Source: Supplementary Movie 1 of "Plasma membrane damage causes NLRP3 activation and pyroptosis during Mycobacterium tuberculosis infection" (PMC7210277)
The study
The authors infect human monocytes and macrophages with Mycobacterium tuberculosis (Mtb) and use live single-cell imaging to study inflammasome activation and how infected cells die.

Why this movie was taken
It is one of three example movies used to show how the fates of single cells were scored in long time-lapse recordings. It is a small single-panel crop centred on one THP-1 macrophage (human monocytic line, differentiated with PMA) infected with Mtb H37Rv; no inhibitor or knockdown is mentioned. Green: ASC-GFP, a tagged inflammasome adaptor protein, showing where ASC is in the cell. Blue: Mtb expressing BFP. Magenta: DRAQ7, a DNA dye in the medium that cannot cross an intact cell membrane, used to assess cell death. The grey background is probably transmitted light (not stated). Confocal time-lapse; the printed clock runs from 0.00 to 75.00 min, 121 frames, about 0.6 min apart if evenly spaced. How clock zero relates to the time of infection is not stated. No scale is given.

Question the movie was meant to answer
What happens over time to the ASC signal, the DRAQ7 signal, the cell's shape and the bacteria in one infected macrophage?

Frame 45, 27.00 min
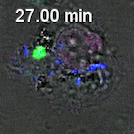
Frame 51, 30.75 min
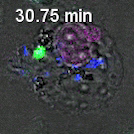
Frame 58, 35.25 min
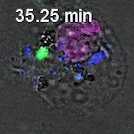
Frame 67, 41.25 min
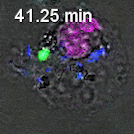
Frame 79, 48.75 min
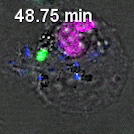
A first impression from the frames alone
The membrane balloon persists, holds vesicles and creeps outward for almost 50 min after DRAQ7 entry. Seen: the balloon forms from about 24.75 min and its fast growth ends near 33 min. It keeps a rounded, mostly continuous outline to 75 min, with mobile vesicles inside, and its edge creeps outward while the nucleus condenses. Known: gasdermin pores pass ions and small dyes, and final rupture is a separate step involving NINJ1 in other cells. Inference: this cell may have stopped in a permeable but unruptured state, with trapped macromolecules still drawing in water. Otherwise the envelope may be a torn but stiff sac. DRAQ7 positivity alone would then overstate rupture.

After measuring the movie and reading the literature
Dead infected cell keeps its swollen membrane balloon
After one tuberculosis-infected macrophage dies and lets DNA dye in, its outer membrane stays as a round, vesicle-filled balloon whose right side keeps moving outward for about 40 minutes, instead of collapsing.

What cannot be tested comes first. Nothing in these data measures rupture: there is no membrane label, graded dextran or single-cell LDH. Whether the balloon is sealed, and what drives its creep, is therefore untested.

What is seen holds in 1 of 1 cell. Once the ASC speck forms at about 22 min, diffuse green falls within three minutes, DRAQ7 reaches the nucleus from about 25 min, and a thin round envelope balloons out, mostly to the right and below. It grows fast until about 33 min and does not collapse. Its rim can be followed to 75 min with small vesicles moving inside.

The slow creep is real but one-sided. With duplicated frames removed, the right and lower-right rim moves 5-7 px outward between 33-36 and 72-75 min. The bottom moves little, and two readings of it disagree before 45 min; the lower left does not move. A neighbouring cell edge and the corpse's central granules stay put while the right rim advances from x=124 to 131, so this is not stage drift. The left remnant slides inward and the nuclear patch moves up, so the corpse also deforms. One focal plane cannot tell added volume from flattening.

Elsewhere the record is mixed. In Movie 4 one infected cell loses its green, gains DRAQ7 and remains a round ghost for about six hours, but another speck-positive corpse or pair there looks irregular. So 2 of 3 speck corpses or groups are round ghosts, and creep is shown in 1 of 3. A slowly necrotic cell in Movie 2 also keeps a balloon, with protein inside.

Several results speak against assuming a seal. The authors' electron micrograph of another dead cell shows membrane gaps, and a bacterial cluster vanishes here at 46.5-49.5 min without change in the rim. Protein loss in Movie 23 is gradual with the outline kept, but that is another stimulus and focus may change. ASC-GFP loss may be recruitment to the speck.

The paper shows this cell to +30 min in Fig 1f and speaks of the ghost cell, but in what I read does not measure the balloon. Supplementary figure images were not viewed. Nearest known: corpses leak proteins of any size yet retain organelles and architecture (PMC10611922); extrusions enlarge after dye entry; blocking NINJ1 sustains balloons; one study saw contraction after lysis. Only the prolonged one-sided creep, in one cell, is left as new. I rate this a new case of a known kind.

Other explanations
1. Permeable but unruptured, swelling by trapped macromolecules (the first reader's inference). For: round rim, slowing expansion, retained vesicles; NINJ1 silencing or glycine sustains such balloons (PMC9754625). Against: rupture untested; corpses that leak proteins of any size also keep architecture (PMC10611922). About 30%, a sub-case of the best explanation.
2. Locally torn but self-supporting sac; creep is relaxation of adhesion or membrane. For: one-sided creep with the left remnant moving 3 px and the nucleus 8 px; FIB-SEM gaps; possible loss of a bacterial cluster. Against: no tear and no vesicle escape seen. About 45%; overlaps the best explanation.
3. Sagging or flattening: outline widens in plane while height falls. For: single plane. Against: central granules do not move, weak evidence. About 20%.
4. Drift, focus or frame-repeat artefact. Against: neighbour and central granules shift 0 px; duplicates removed. Under 5%.

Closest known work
PMC10611922 (opened, selected passages), nearest: pyroptotic mouse macrophage corpses release soluble proteins without size limit but retain organelles and membrane architecture. Same: retained permeable envelope. Left as new: the one-sided slow advance of the rim in a human Mtb-infected cell, n=1.
PMC5682879 (opened, passages): mouse macrophages; swelling scored as rounded membrane extrusions that enlarge after dye influx; death separable from lysis. Same: post-dye balloon growth. Differs: RodTox, protein signal used for lysis.
PMC9754625 (opened, passages): NINJ1 silencing or glycine sustains balloons in human and mouse macrophages and suppresses LDH release. Differs: intervention and membrane label; here untreated.
PMC6294780 (opened, passages): balloon-like protrusions with loss of membrane integrity; volume rises up to 50% then contracts after lysis. Differs: here the right edge keeps moving outward.
PMC11695261 (abstract only): pyroptotic corpses keep filopodia.

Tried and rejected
Threshold edge finding and circle fits in Movie 1 gave unstable radii (45 to 58 px, not monotonic) and were replaced by path tracking. The circle fit of Movie 4's ghost hit or wandered near its search limits and is not used; persistence there rests on viewed frames. The speck's +3 to +4 px shift suggested stage drift; fixed landmarks rejected that. The second bottom-rim reading disagrees with the tracked path before 45 min, so no claim rests on the bottom rim. Diffuse GFP loss as proof of leakage was rejected because speck recruitment also depletes it. Magenta tint inside the balloon (-0.6 at 30 min, about +0.3 later, background about -2) is too small to interpret. Movie 2: fixed-box green drops from 37 to 15 when the first bleb retracts, then stays 11-14 against background 4-5, so retained protein is detectable.

